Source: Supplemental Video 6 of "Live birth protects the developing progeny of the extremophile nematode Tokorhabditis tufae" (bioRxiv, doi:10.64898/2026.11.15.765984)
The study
T. tufae lives in Mono Lake, a salty, arsenic-rich lake. Unlike most nematodes, which lay eggs, it carries its young in the uterus and bears larvae. The authors study the anatomy, physiology and behaviour of mothers and larvae, and compare them with egg-laying nematodes.

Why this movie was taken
It is part of the tests of what the mother contributes to birth. Two day-2 adults (the second day of adulthood) are shown side by side in transmitted light, with no fluorescent marker. Left, labelled "Viable adult": a live adult. Right, labelled "SDS-treated": an adult exposed to the detergent SDS to kill it; the methods give 0.3% SDS for four minutes, a brief treatment chosen to kill the mother but not the larvae inside her. The caption says real time; no clock is printed, and the frame rate for this movie is not clearly stated. Scale bars 0.2 mm.

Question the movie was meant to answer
What part, if any, does the living mother play in the birth of her larvae, judged by comparing a viable and an SDS-treated adult?

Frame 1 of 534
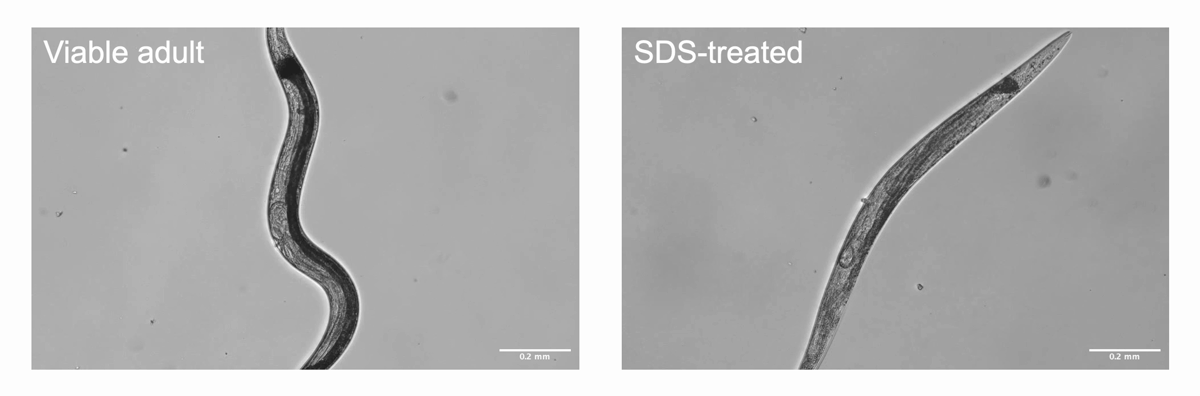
The mother is a living brood chamber: her uterus shares the body cavity with the intestine, and fully formed larvae must leave through the vulva, a slit at midbody whose vagina is constricted by a sphincter muscle in this species (PMC8363662). In the viable adult, the intestine is the dense, opaque tube along one side. Beside it the paler uterus is packed with long, fine-lined bodies lying lengthwise, probably elongated larvae, and a coiled one, or a late embryo, sits folded in an oval next to the small bright notch on the body wall that is probably the vulva.

In egg-laying nematodes such as *C. elegans*, motor neurons trigger vulval and uterine muscles to open the vulva and expel passive eggs. Here the cargo can itself move, so birth could depend on maternal muscle, larval wriggling or both. Killing the mother while sparing her young should separate these.

The viable adult shows no birth under way and holds the sinuous bends expected of working body-wall muscle. The SDS-treated one lies in a single shallow curve, consistent with lost muscle activity, though one frame cannot prove death. From her probable vulva sticks a blunt, dark-edged peg roughly 0.02 mm long, perhaps a larval end already partway out or else an everted vulval lip. Elongated contents and an oval outline, an embryo or a folded larva, lie behind it.

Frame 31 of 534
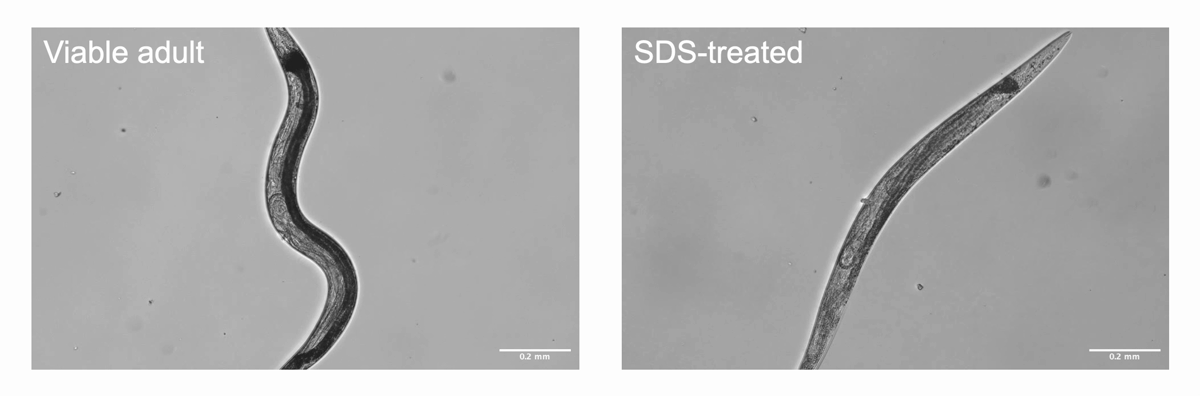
The viable mother is already crawling, tail end first along her own curve, although her S-shape seems to stand still. Relative to the loose particles, her vulva and the abrupt edge of her intestine shift about 0.05 mm along the body's track, while the bends stay with the particles. Passive drift would carry bends and landmarks together, so body-wall muscle on opposite sides is probably contracting alternately to pass waves along her. Her coiled larva or late embryo stays folded beside the probable vulva, and the slit shows no opening.

The SDS-treated mother holds exactly the same shallow curve, as expected if her body-wall muscle no longer works. Inside her, however, the young move: the oval outline enlarges and fine lines beside it rearrange, while her pharynx and hind body stay unchanged in the same frames, so focus or drift is an unlikely cause. Live larvae are probably writhing inside a motionless body. The blunt peg stays at her vulva with little change in length.

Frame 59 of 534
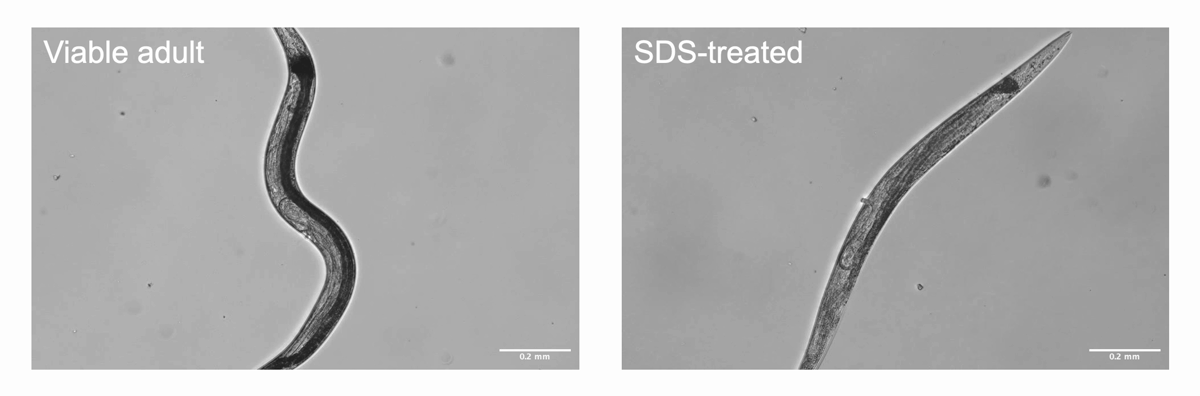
The viable mother keeps crawling in the same direction, slightly faster. Her bends stay almost in place relative to the loose particles, while the abrupt edge of the dense intestine and the probable vulva both advance about 0.07 mm along the same curved track. Head and tail are not distinguishable here. The wave of body-wall contraction is therefore continuing steadily.

As the vulval region leaves the bend and straightens, the coiled larva or embryo rides with it and looks slightly longer, probably because its surroundings are deformed. Crawling may therefore squeeze the brood, but the slit stays closed and no larva emerges.

The SDS-treated mother's outline does not change, which fits muscle failure, but the contents beside her vulva do. A curved dark line becomes visible running inward from the base of the peg and turning along the uterus, and the oval outline lengthens. The peg is thus probably the end of a larva whose body continues inside her, and that larva is shifting while she lies still. Nothing leaves her vulva completely.

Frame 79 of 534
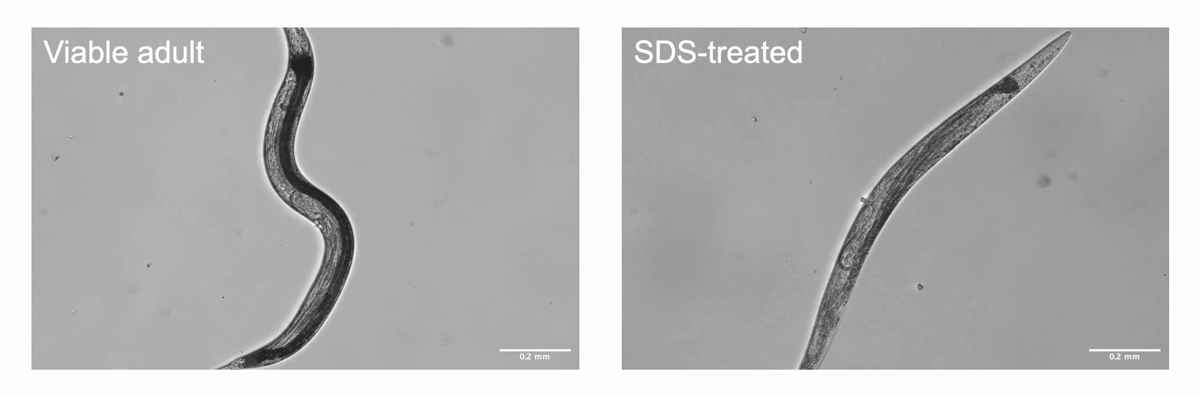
The viable mother keeps sliding along her own curved track. Her bends stay fixed relative to the loose particles, while the dense end of her intestine and the probable vulva both shift about 0.05 mm past them, so the body-wall muscle wave is still driving locomotion. She travels with the opposite end leading, and that end now comes into view as a paler taper. If the abrupt intestinal edge marks the junction with the pharynx, as its shape suggests, she is backing up, but this is a guess.

The vulva enters the concave side of the next bend, where muscle on that side is probably shortened. The coiled larva or embryo stays beside it as an intact oval, and the slit does not open. Bending that deforms this region is therefore not enough, here, to release a larva.

The SDS-treated mother stays motionless, but the peg at her vulva tilts slightly and the contents directly behind it keep shifting, more than any other change in her body. This fits a larva slowly working at the exit, with no measurable gain in exposed length over this interval.

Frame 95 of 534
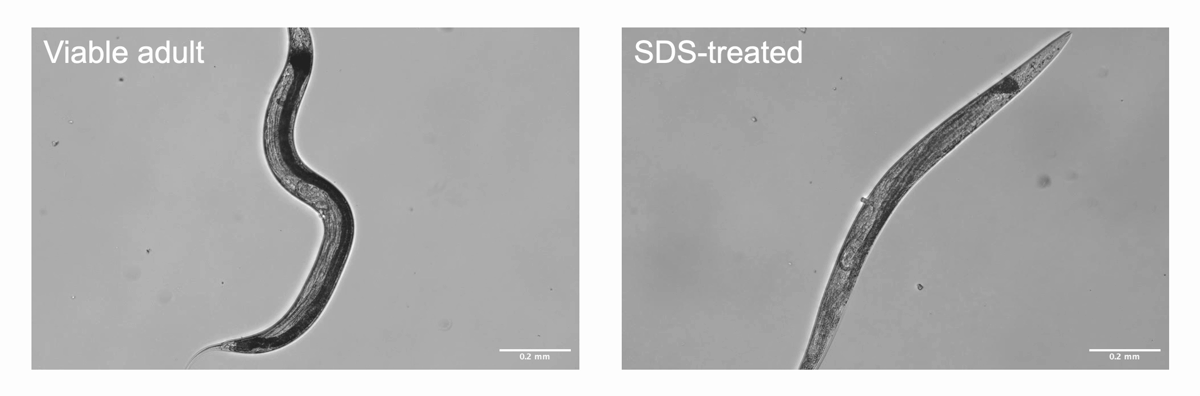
The viable mother is backing up. Her leading end now comes fully into view as a fine, whip-like tail beyond the intestine, which supports my earlier guess and makes the abrupt intestinal edge at the other end the junction with the pharynx. The SDS-treated mother shows the same dark edge, followed by a pale pharyngeal region.

Backing slows. The whole field jumps briefly, animal and particles together, but relative to the particles the vulva and hind intestine gain only about 0.02 to 0.03 mm. The waves in her body-wall muscle are probably weakening or pausing, perhaps before she changes direction. Her vulva stays on the concave side of the bend, with the folded larva or embryo beside it. Its contents near the vulva look slightly rearranged, but bending or focus could explain this. No larva emerges.

The SDS-treated mother keeps her posture. The peg at her vulva holds nearly the same angle and length, while the folded outlines behind it change only slightly, so the larva there makes little progress over this short interval.

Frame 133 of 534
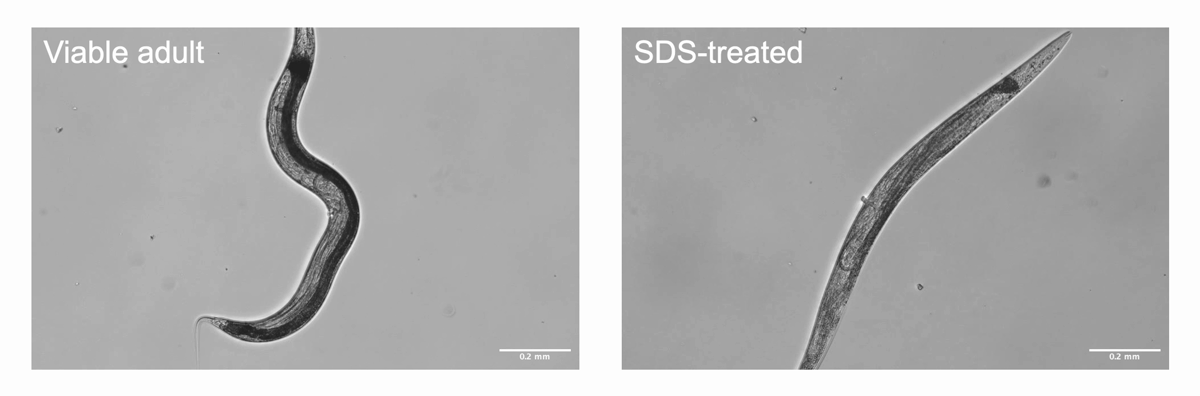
The viable mother is still backing up, which rules against a stop or reversal here. Relative to the loose particles, her vulva and intestine slide about 0.04 to 0.05 mm tailward, fairly evenly but more slowly than in the earlier steady backing. Her midbody bend stays nearly fixed to its surroundings. Behind it, the hind body bends more strongly toward the vulval side and a shallow opposite bend appears, probably fresh body-wall muscle contraction that will pass forward as she reverses. The whip-like tail folds sharply back as its base advances, perhaps dragged passively by the medium.

The vulva now reaches the apex of the inner curve, where body-wall muscle on its side is probably near its shortest. Lines between it and the oval larva or embryo shift slightly, but bending could explain this. The slit stays closed, so even strong local bending has not expelled the young.

The SDS-treated mother does not move, but the peg at her vulva does: its tip swings toward her head and its base forms a clearer bend against the body wall. A passive lip or leaked material would not be expected to swing by itself beside a still body, so this is probably a live larval end flexing at the exit.

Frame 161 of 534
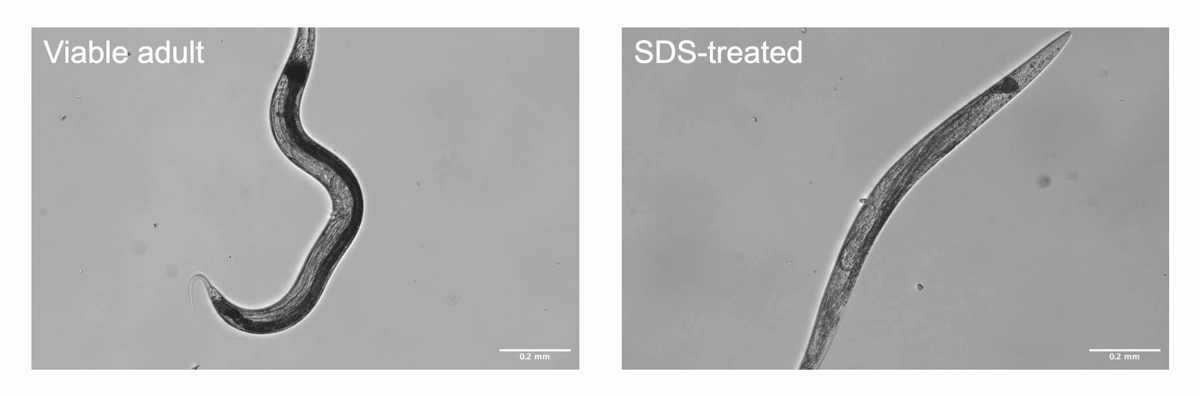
The viable mother keeps backing up, and her body is feeding into a new, deeper curl at the hind end. Relative to the loose particles, her vulva and pharynx-intestine junction slip about 0.03 to 0.05 mm tailward while the midbody bend stays with the particles, so the muscle wave still passes forward along her. Her tail base swings progressively toward the vulval side, probably because body-wall muscle there is shortening to start the next bend. The whip-like tail lags as a rounded hook, consistent with passive drag.

The vulva has passed just beyond the apex of the inner curve, and the slit stayed closed on the way through: full local bending alone did not release a larva in this pass. The folded larva or embryo stays beside it, with a less distinct outline and bright spots shifting nearby. Larval movement could do this, but so could tissue deformation or focus.

The SDS-treated mother lies still while the larval end at her vulva swings back: its tip turns away from her head and begins to hook tailward. Reversing the swing of the previous interval makes active flexing by the larva the best explanation, because pressure or leakage would push in one direction.

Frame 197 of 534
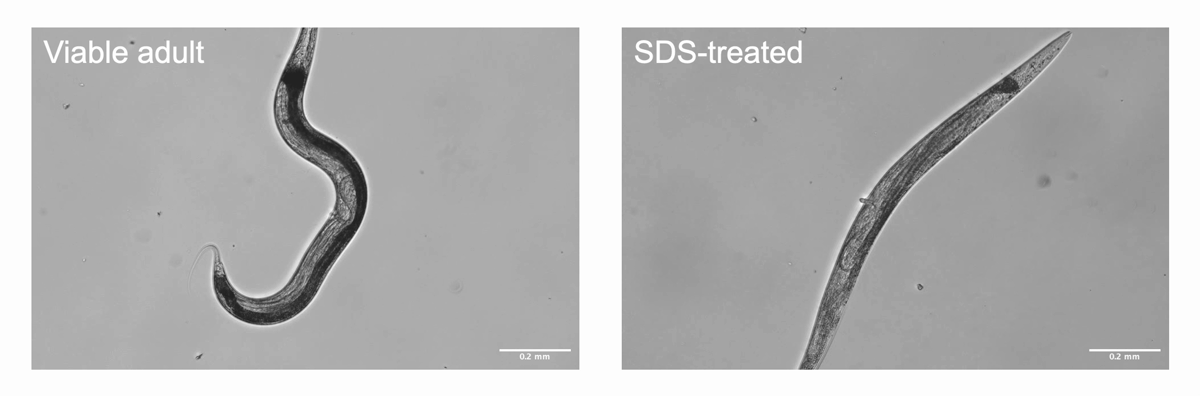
The viable mother is still backing up while the brood next to her vulva rearranges. Relative to the loose particles, her vulva, pharynx-intestine junction and tail base slip about 0.03 to 0.05 mm along her track while the midbody bend stays in place, so the body-wall muscle wave keeps passing forward. The hind curl deepens as the tail base swings round.

The folded larva or embryo, indistinct before, now shows a clear curved outline. A rounded end or fold appears against the vulva and stays there, crossed by an oblique line. Focus may have sharpened it, but the neighbouring lengthwise contents look much the same, so I favour a real local shift. The larva may be turning, or uterine muscle or body bending may be pressing it toward the exit; these frames cannot separate them. The slit stays closed and no larva emerges.

In the SDS-treated mother the larval end keeps flexing. It hooks tailward, then straightens again, and reaches roughly 0.03 mm beyond a body wall that does not move. The larva is therefore active at the exit but gains ground very slowly.

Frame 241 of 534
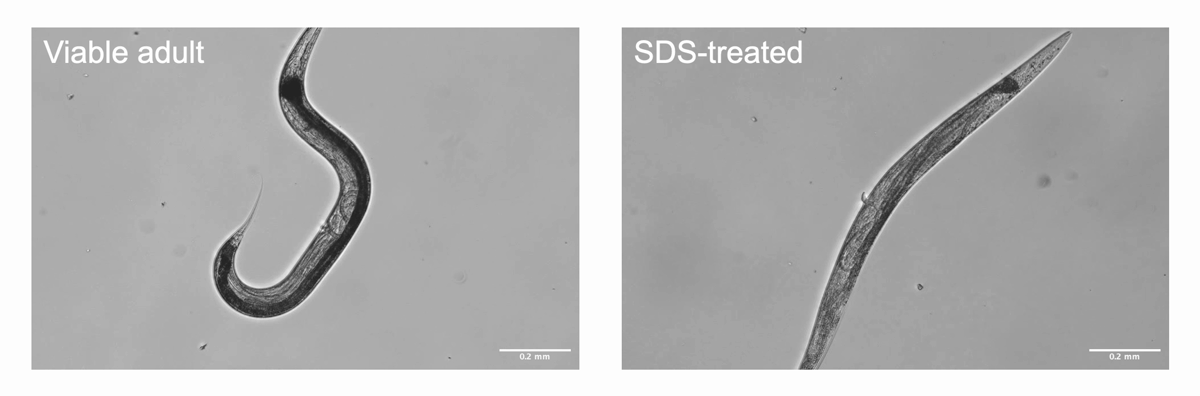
The viable mother keeps backing up, somewhat faster than before. Relative to the loose particles, her vulva and pharynx-intestine junction slip about 0.06 mm or slightly more along her track while both large bends stay nearly in place, so body-wall muscle is still passing its wave forward. As her tail base rounds the hind curl, the whip-like tail stays hooked, then unfolds late in the interval and points ahead. Drag alone would keep it trailing, so elastic recoil or release from the surface probably contributes.

The vulva moves into the straighter segment, where wall muscle on its side is probably relaxing. The rounded larval or embryonic outline persists beside it and lengthens slightly. Its persistence argues against a brief focus effect, but not for birth: the slit releases nothing.

The SDS-treated mother's body remains still while the larva at her vulva swings its exposed end toward her head and pushes out further, to roughly 0.04 mm. The blunt peg is now a slender, hooked tip, continuous with a curved line that runs back into the uterus. Its repeated swings make active emergence more likely than leakage, although residual pressure in her body could still help.

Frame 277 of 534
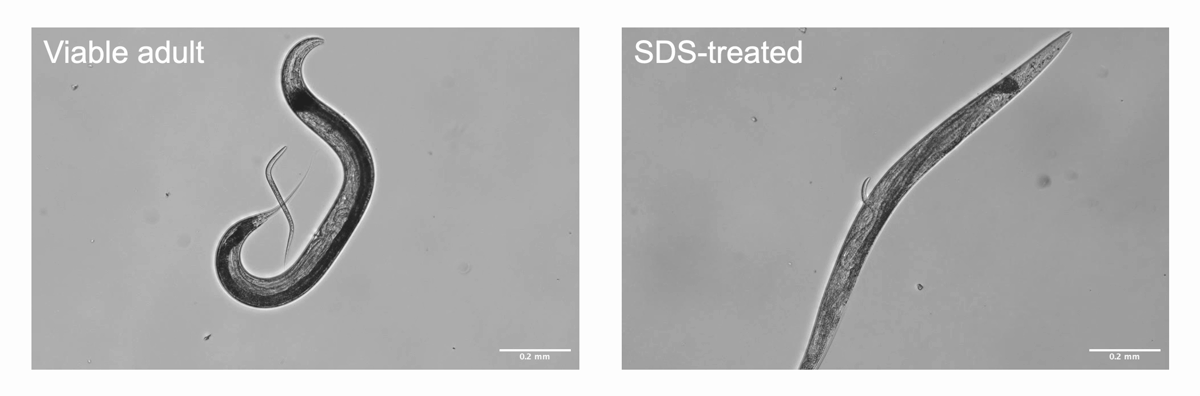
Both mothers are now releasing larvae, at very different speeds. In the viable mother, the outlines next to the closed vulva shift while she keeps backing. Then a blunt tip pokes through the slit and stands out straight to about 0.07 mm; the larva bends sharply when nearly half out; and one step later it lies free, about 0.35 mm long, with its tapered tail nearest the vulva. The whole passage takes about six frames and is head first. I see no gaping or twitching of the slit beforehand. In this study's companion recordings, vulval twitching precedes *C. elegans* egg laying but not live birth in this species. Larval thrust, a pulse of pressure from her muscles or a sudden opening of the vaginal sphincter could all explain the speed, and none is reported here. Curved outlines remain inside, so others wait.

The SDS-treated mother stays motionless while the larva at her vulva lengthens gradually to about 0.07 mm as a slender, curved end, still joined to a line that bends back into the uterus. It is probably working its own way out. Maternal activity may therefore speed birth without being needed for emergence.

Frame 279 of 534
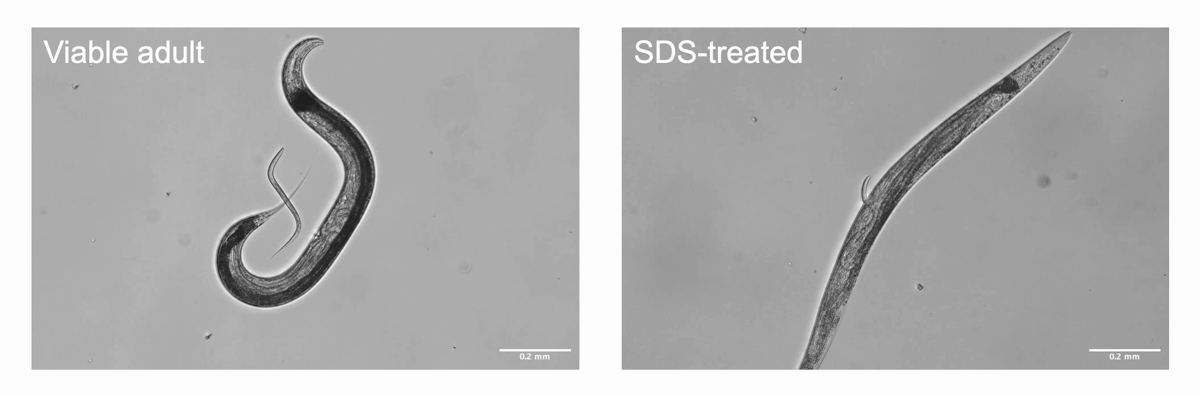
The newborn larva is already moving by itself. Its hind half bends sharply, swinging the fine, tapered tail about 0.05 mm away from the mother's vulva while the middle of that half bulges slightly toward her. The front half changes little, and her body and tail stay almost still, so neither drift nor a push from her explains this well. Most likely the larva's own body-wall muscle is shortening on one side, although elastic recoil after expulsion could add to it. Working muscle so soon after birth means the larva could have helped with its exit, but does not show that it did.

The viable mother's slit looks closed again, and curved outlines remain beside it, probably the next larvae, so this birth has not emptied her uterus.

The SDS-treated mother's emerging larva does not visibly advance. Over so short an interval this cannot distinguish a pause from slow progress.

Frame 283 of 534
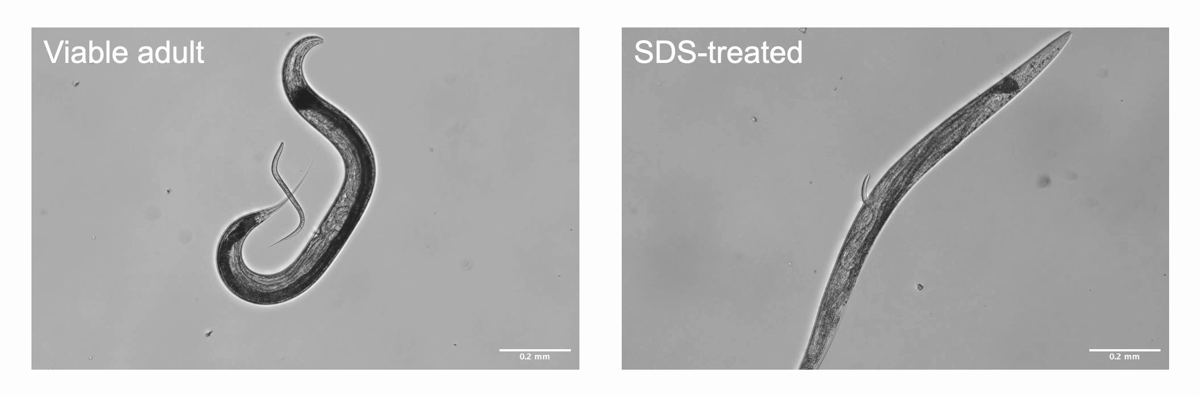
The newborn larva keeps bending under what is probably its own muscle power. Its hind bend sharpens further, and once a small shift of the whole field is allowed for, the tail tip swings roughly another 0.03 mm in the same direction as before. At the same time, its front bend opens slightly and its midbody edges toward the mother's vulva, while her body and tail stay almost still. Recoil after expulsion should straighten a bent body, so one bend deepening as the other relaxes makes recoil less likely than I allowed. The pattern fits body-wall muscle shortening unevenly along the larva, perhaps the start of an undulating wave, though it has not yet crawled away.

The viable mother's slit stays closed, with curved outlines still waiting beside it. In the SDS-treated mother, the partly emerged larva's exposed end may shift very slightly, but it makes no clear advance, so its exit remains slow.

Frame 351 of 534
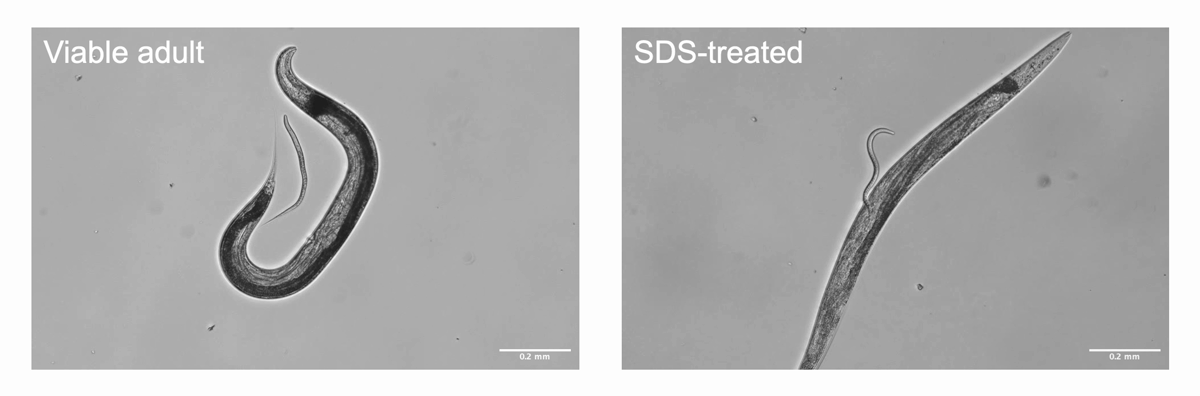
The larva in the SDS-treated mother is now bending its way out of a body that does nothing visible. Its exposed length grows progressively from about 0.07 to 0.25 mm, faster than before, while it changes from nearly straight to S-shaped and its free end hooks over. Inside her, the oval outline behind the vulva shrinks and disappears as this length comes out, so it was probably the larva's own folded hind body, not an embryo, and it is being drawn out straight. Residual pressure could push a larva outward, but these changing bends probably need its own body-wall muscle. This strengthens my view that maternal movement is not required for exit, though the larva's hind part is still held at the vulva.

The viable mother's newborn straightens its front half and shifts about 0.05 mm headward, mostly early, when her tail hardly moves. That fits a first crawling stroke; afterwards it largely holds its pose. She keeps backing slowly, her vulva slipping about 0.03 to 0.04 mm tailward as her tail swings clear of the newborn. Curved outlines persist beside her closed slit, and no second larva follows.

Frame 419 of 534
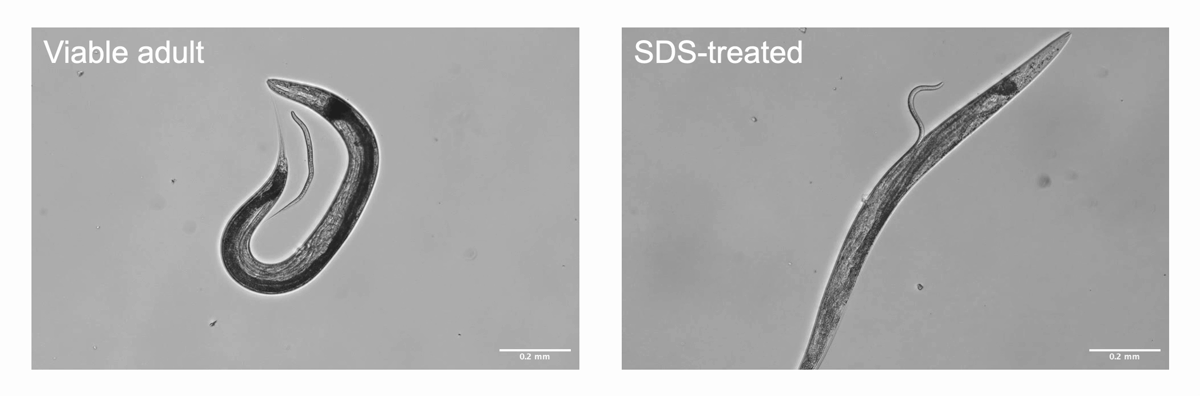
The larva of the SDS-treated mother completes its own birth and crawls away. Its tapered tail slips free of the vulva last, at about frame 375, so it left head first. S-shaped bends travel along its body, its tail flicks outward and then settles against the mother, and its front end advances almost 0.2 mm toward her head while her outline never changes. Its body-wall muscle must supply most of this propulsion, and pressure in her body cannot explain travel after release. Larval effort therefore seems enough to finish birth. Emergence was slow: a larval end was probably already at the vulva in the first frame, so it took more than 370 frames, against about six in the viable mother. A living mother may speed birth by pressure or by relaxing her vaginal sphincter, but SDS could also have weakened the larva or stiffened the opening. A small stub remains at the vulva, and no second larva follows.

The viable mother backs about 0.05 mm along her track as her head swings outward and straightens. Her newborn bends its head and partly relaxes it with little net travel. Her vulva stays closed beside the remaining brood.

